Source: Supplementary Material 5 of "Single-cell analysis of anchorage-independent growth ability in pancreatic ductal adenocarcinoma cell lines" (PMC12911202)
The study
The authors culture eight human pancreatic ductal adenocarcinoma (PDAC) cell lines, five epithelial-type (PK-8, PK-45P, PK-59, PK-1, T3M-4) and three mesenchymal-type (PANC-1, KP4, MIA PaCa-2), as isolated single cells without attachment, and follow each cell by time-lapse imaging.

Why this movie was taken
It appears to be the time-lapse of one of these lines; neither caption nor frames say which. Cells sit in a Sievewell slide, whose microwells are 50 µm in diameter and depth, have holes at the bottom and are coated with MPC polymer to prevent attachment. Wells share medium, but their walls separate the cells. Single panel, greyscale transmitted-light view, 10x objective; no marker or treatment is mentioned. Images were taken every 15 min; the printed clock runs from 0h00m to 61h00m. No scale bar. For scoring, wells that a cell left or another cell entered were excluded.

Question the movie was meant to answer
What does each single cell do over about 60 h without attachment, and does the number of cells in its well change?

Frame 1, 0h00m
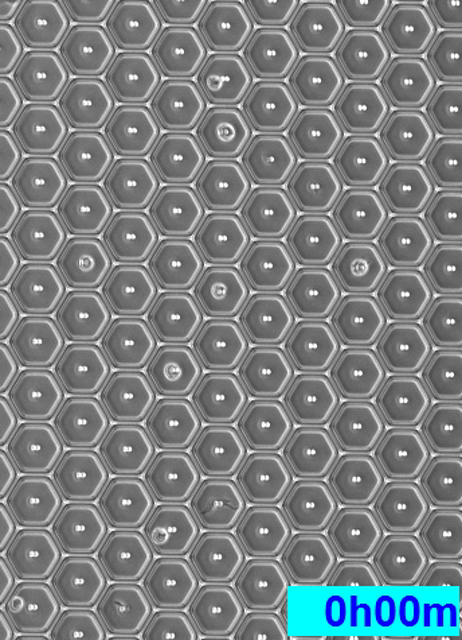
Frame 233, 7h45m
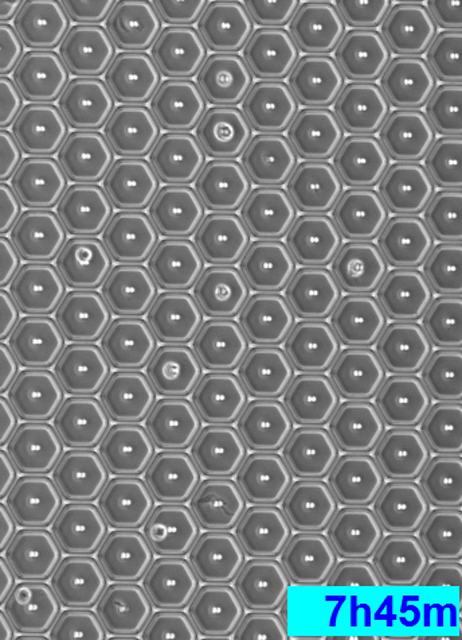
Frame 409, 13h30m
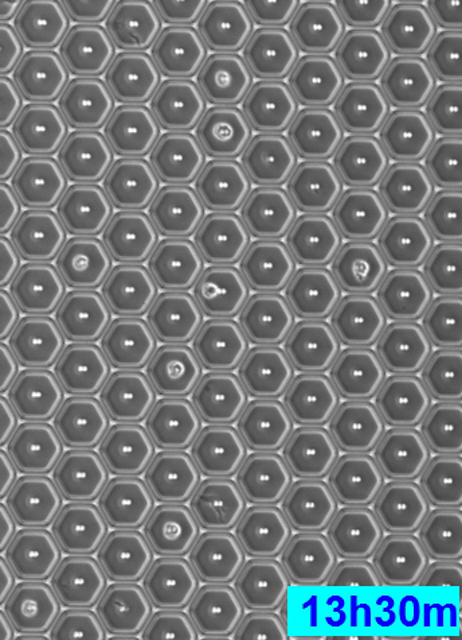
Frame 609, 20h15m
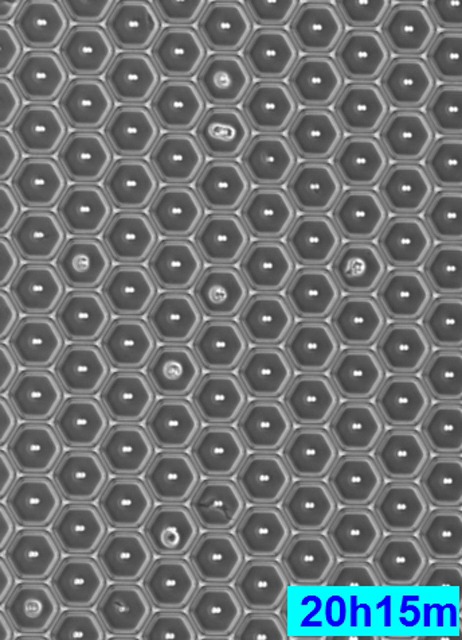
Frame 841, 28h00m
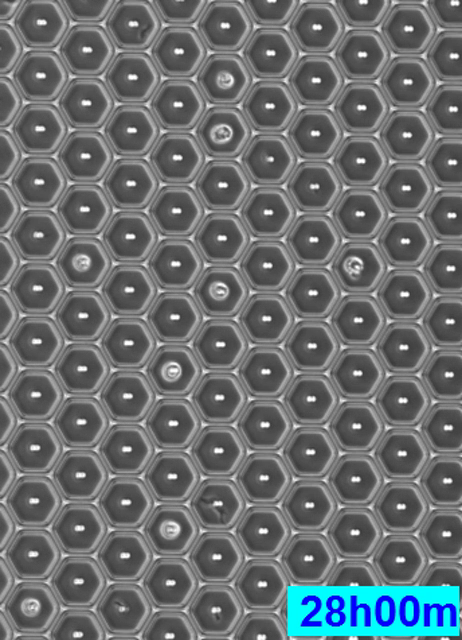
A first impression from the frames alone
Cleaved cell returns to a single round outline for about three hours, then becomes two-lobed again. The frames show two touching lobes at 8h15m-8h30m, one elongated body near 10h15m, a single round outline at 12h00m-13h45m, and two lobes again by 15h45m. A doublet compacting or turning end-on explains this most simply. Alternatives are partial furrow regression followed by re-furrowing, or an unsevered bridge pulling the sisters back together. In detached fibroblasts cytokinesis is known to stall before abscission, so a reversible, incomplete division in a carcinoma cell without attachment would matter for how cell number is scored.

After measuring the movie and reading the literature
Divided cancer cell looks single, then double again
After one floating pancreatic cancer cell split in two, the pair took on a single round outline for about three hours and then showed two lobes again, so one snapshot could mistake it for an undivided cell; why it rounds up was not tested.

What rounds the pair up was not tested: there is no membrane label, nuclear label or z-section. What is seen is the outline. In the one dividing cell of this movie, the mother is round at 8.01 h and two touching lobes appear at 8.28 h. The pair shortens gradually, has one round outline from 11.35 to 14.28 h and is two-lobed again by about 15.1 h. Median aspect ratio goes 1.05 before division, 1.29 at 9-11 h, 1.09 while round and about 1.5 afterwards. Undivided neighbours do not follow this course. Other round bouts recur near 21.5, 27-30 and 35-37 h, and the cell ends clearly double.

The well layout identifies the line as PK-1 and the cell as the one arrowed in Fig. 1. The paper reports that it became two, not that it looked like one in between.

Simple turning end-on fits less well than compaction. The narrow width was 19.3 px when elongated and 20.5 px when round, the change was graded, and 12-13 consecutive images were round. But the width gain is about one pixel, images are not independent, and a MIA PaCa-2 doublet briefly looks nearly round without compacting. Size cannot separate compacted sisters from a re-fused cell. I favour adhesive compaction (about 0.55), over an upright pair (0.2) and furrow regression (0.18).

The full sequence was measured in 2 of 8 dividing wells across five movies: this one and one T3M-4 well, two-lobed at 14.0-15.4 h, round from about 16 to 57 h, then elongating to 1.35-1.5. That late elongation could instead be a second division. Two neighbouring T3M-4 wells lose lobes by eye. It was absent in 6 of 6 other doublets: three presumed PK-45P, one KP4, two MIA PaCa-2. PK-1 and T3M-4 have high E-cadherin and MIA PaCa-2 has the lowest of four lines, which suits adhesion, but PK-45P is classed epithelial and did not compact, so no rule by line can be drawn from these counts.

For scoring, the point is narrow: an endpoint image taken in a round phase could count a pair as one cell. Here the 60 h image fell in a lobed phase and the pair was counted as two. Whether the published percentages are affected was not tested.

A similar masking is in print: lobes of cytokinesis-blocked cells become indistinguishable in methylcellulose (PMC3741384), and Ras-transformed sisters stay in contact so that a bridge cannot be excluded (PMC6702736). What remains new is the timed lobed-round-lobed sequence in a carcinoma pair.

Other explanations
1. Pair held upright or end-on without shape change: about 0.2. For: the well is 50 µm deep, and brief end-on dips occur elsewhere. Against: width excess, graded change, length of the run. The shuffle test (longest run 13 vs 6 at the 99.9th percentile) ignores autocorrelation (lag 1 = 0.75), and the Mann-Whitney p-values in a check treat successive images as independent; both are descriptive only.
2. Partial furrow regression or an open bridge pulling the sisters together, then re-lobing: about 0.18. For: the round phase returns nearly to the mother's size, and detached non-transformed cells are known to stall before abscission. Against: size does not discriminate (prolate estimate 4922 vs 4736 px³); repeated alternation fits adhesion better; slow re-lobing is unlike a mitotic furrow. Not excluded.
3. One sister engulfing the other (entosis), then escape: about 0.05. No vacuole or crescent is resolved at 10x.
4. Segmentation, focus or repeated-frame artefact: about 0.02. It is visible in the raw frames, and neighbours in the same images do not change.
For T3M-4 the late elongation could be a second division or re-furrowing of a binucleate cell. It built up over 2-3 h, unlike the abrupt event at 14 h, but this was not tested.

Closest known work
Nearest, opened: PMC3741384, GD25 cells blocked in cytokinesis in suspension. Its Movie S2 legend says the two lobes 'are not distinguishable' because methylcellulose promotes close association of the lobes, and that cells entering mitosis disrupt the contacts. Same: one apparent outline hides two lobes. Left as new: a timed lobed-round-lobed sequence in a carcinoma pair in a microwell without a reported thickener.
PMC6702736 (opened passages): detached BJ cells stay bilobular for 25 h, septin prevents regression; Ras-transformed cells divide in suspension but stay in close contact, so a remaining bridge could not be excluded from movies. No return to round then re-lobing in the passages read.
PMC6659675 (opened passages): E-cadherin and desmosomes in PK-1; no doublets followed.
PMC5505699 (opened passages): mitosis-driven entosis, including daughters engulfing each other.
PMC12191188 (opened passages): cytokinesis in suspended mesenchymal stem cells.
PMC5735089, PMC5823655 (abstracts only): abscission failure without adhesion in Dictyostelium and fibroblasts.

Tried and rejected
The first crop missed the cell. The first segmentation merged pore-glint patches into the mask and was replaced by wall-ring registration. A volume test to separate compaction from regression is undecidable: both predict a mother-sized outline. The run-length permutation is not a valid null because AR is autocorrelated. A dependence on epithelial type was considered and dropped: presumed PK-45P goes against it (0 of 3). KP4 AR also falls late (after about 54 h), but that well then holds three clustered cells and was not counted.

